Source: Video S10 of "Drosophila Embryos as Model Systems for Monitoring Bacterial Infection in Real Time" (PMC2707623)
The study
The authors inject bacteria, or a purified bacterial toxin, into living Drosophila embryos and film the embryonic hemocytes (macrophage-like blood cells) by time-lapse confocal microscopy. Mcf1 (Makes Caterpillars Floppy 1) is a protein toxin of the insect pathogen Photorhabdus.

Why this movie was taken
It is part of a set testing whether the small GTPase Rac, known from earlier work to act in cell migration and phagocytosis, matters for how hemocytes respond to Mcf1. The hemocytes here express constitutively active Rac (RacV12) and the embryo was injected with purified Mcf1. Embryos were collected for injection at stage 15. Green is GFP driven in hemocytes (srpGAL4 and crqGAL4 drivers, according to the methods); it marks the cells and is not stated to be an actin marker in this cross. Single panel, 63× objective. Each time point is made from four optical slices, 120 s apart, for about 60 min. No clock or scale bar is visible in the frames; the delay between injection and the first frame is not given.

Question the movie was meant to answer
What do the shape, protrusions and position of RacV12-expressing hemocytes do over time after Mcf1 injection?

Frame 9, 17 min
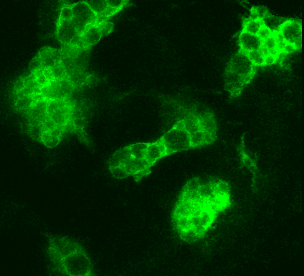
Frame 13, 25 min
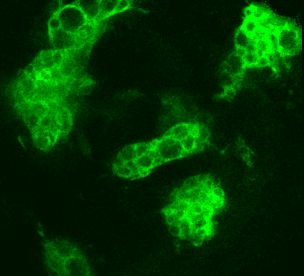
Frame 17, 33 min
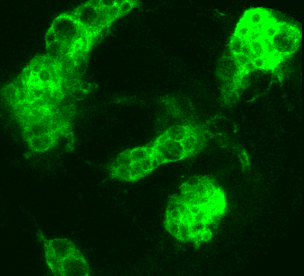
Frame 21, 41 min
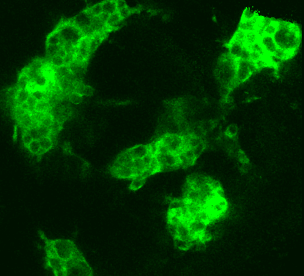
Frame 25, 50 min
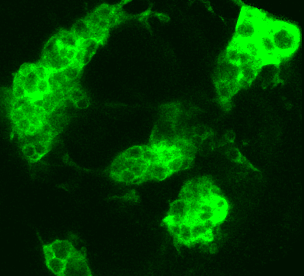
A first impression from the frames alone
One flank of the pair sprouts protrusions repeatedly, although RacV12 should remove local control. Seen: nearly the same stretch of edge makes a ruffled outgrowth from 12 min that sharpens into two spikes at 19 min and shrinks by 25 min. A small spike follows near 29 min. At 35-41 min a bulge opens into a loop and shrinks to a lobe, which becomes a dot by 43-46 min. A branched arbor then lies beside the site from 48 min and appears joined to the pair at 52-56 min. Much of the remaining outline stays smooth. Known: RacV12 is GTP-locked, so uniform Rac activity alone does not predict a repeating site. Inference: a local limit downstream of Rac (SCAR/WAVE, PI3K lipids, an adhesion or a weak cortical patch) may persist through each collapse and allow regrowth. The earlier notes treat these as separate episodes.

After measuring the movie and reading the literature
One cell edge regrows protrusions, perhaps by chance
In one fly blood cell carrying an always-on form of the protein Rac and exposed to a bacterial toxin, one short stretch of edge grew and lost small protrusions three times in an hour, with a doubtful fourth, but a test allowing for how that stretch was chosen could not rule out chance.

The decisive test came out against the claim. If one flank of this RacV12 hemocyte pair is a special site, protrusions should start there more often than shuffled ones. When I shifted each episode at random and let the test pick the best window, the observed grouping was not unusual: P = 0.17, or 0.41 without the last, doubtful episode, and 0.066 or 0.24 with the upper flank included. A simpler test gave 0.005 to 0.048 on the lower flank, but it ignores that the flank was chosen because it was active.

The protrusions themselves are real. There are three clear episodes and one doubtful one, in one cell pair: ruffles and spikes at frames 6-12, a spike at 15, and a bulge that opens into a loop and shrinks to a dot at 18-22. A branched structure follows from 24, but its link to the cell is dim until frame 28. The zone 18-36 pixels from the left tip was occupied in 13 of 23 frames and the two neighbouring lower zones in none, with the same ranking at five thresholds. Seven of those 13 frames are the branched structure. Other parts of the pair also protrude, including the left tip and, persistently, the right end.

Nor does the genotype make this strange. In Video S9, the one RacN17 cell I measured had an active right flank in 28 of 30 frames, pausing at 19-20 and resuming; a neighbour's process adds to that signal. So an active flank does not require locked-on Rac. Another RacN17 cell changed sides. RacV12 expression also does not show that Rac activity is uniform, because endogenous Rac and effector limits remain (established knowledge and inference).

What is seen is intermittent ruffling in a stationary macrophage. The cause is untested. A favoured patch, chance, or probing of unlabelled debris all remain open; the loop at frame 20 resembles a cup. Because the left cell barely moves, a site in the cell cannot be told from one beside it. There is no toxin-free RacV12 movie and no actin, SCAR or lipid reporter.

The paper already says these cells make small dynamic protrusions, and Figure 6B shows the spike and the lobe, though its arrows point elsewhere. Regrowth of collapsed ruffles under active Rac1 is known from light-activated cells (PMC8042924). What is left is one uncorrected sighting, of low interest.

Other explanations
1. Chance grouping on a flank picked because it was active. For: P = 0.17 (0.41 without arbor) after searching windows. Against: neighbouring lower zones nearly empty at five thresholds; few episodes give the test little power. About 40%.

2. Outside cue: debris, a corpse or matrix below the flank is probed or engulfed. For: the loop at frame 20 looks like a cup that shrinks to a dot by 22. Against: no unlabelled object is visible. A site fixed in the cell and one fixed in the surroundings cannot be separated, because the left cell barely moves. About 30%, overlapping a real favoured patch.

3. The arbor belongs to another cell or focal plane. For: dim link at frames 24-27. Against: visible strand at 26-28, stronger link at 28. About 35%, for that episode only.

4. A RacV12-specific persistent patch downstream of Rac, the first reader's idea. For: Drosophila CYRI binds RacV12 and restrains the WAVE pathway (PMC11519390), so a local brake is possible. Against: 1 of 1 RacN17 cell measured also keeps an active flank; clustering is not shown; no reporter. About 5%.

5. Imaging artefact (drift, focus, gain). Against: small drift, edge-aligned measure. About 5%.

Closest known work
PMC8042924 (opened, passages), the nearest: repeated photoactivation of Rac1 in RPE1 cells re-initiates growth on collapsed ruffles. Same: active Rac, collapse, regrowth at an existing ruffle. Differs: light-switched input, dorsal ruffles, cultured cells. Left as new: only an uncorrected sighting of regrowth at one edge zone in one embryonic RacV12 hemocyte pair, not shown to exceed chance.

PMC11519390 (opened, passages): Drosophila CYRI binds RacV12 and limits lamellipodial spread in macrophages. Same: fly macrophages and a brake on Rac's effector pathway. Differs: no repeated site followed.

PMC3237434 (opened, passages): paxillin confines Rac activity and lamellipodia to corners of square islands. Same: adhesion limits where protrusions form. Differs: fibroblasts with normal Rac, not cycles at one site.

PMC8942371 (abstract opening only): Rac1-GTP peaks and nadirs limit protrusion-retraction cycles. Same: local cycles. Differs: not locked-on Rac.

PMC2707623 (source, opened): small dynamic protrusions in RacV12 + Mcf1 hemocytes; recurrence not analysed.

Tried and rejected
Simple span test: set aside because it ignores post hoc choice; the search-corrected shuffle did not support clustering. First kymograph (threshold 85) cut into the body and was discarded. S9 angular kymograph merged neighbours; replaced by a row-by-row edge measure whose outline I checked. It contradicted my eye reading of three separate bouts in a check: activity is mostly continuous with one pause at frames 19-20. In a check another S9 cell changed its active side during the movie, so a fixed flank is not general even there. Drift and repeated frames rejected. Cannot be run: RacV12 without Mcf1, F-actin/SCAR/PIP3 reporters, labelled debris, more RacV12 embryos. All ten searches (17, 18, 19, 23, 24, 25, 29, 30, 33, 34) returned no paper on a repeating site in RacV12 hemocytes; they cover open titles and abstracts only.

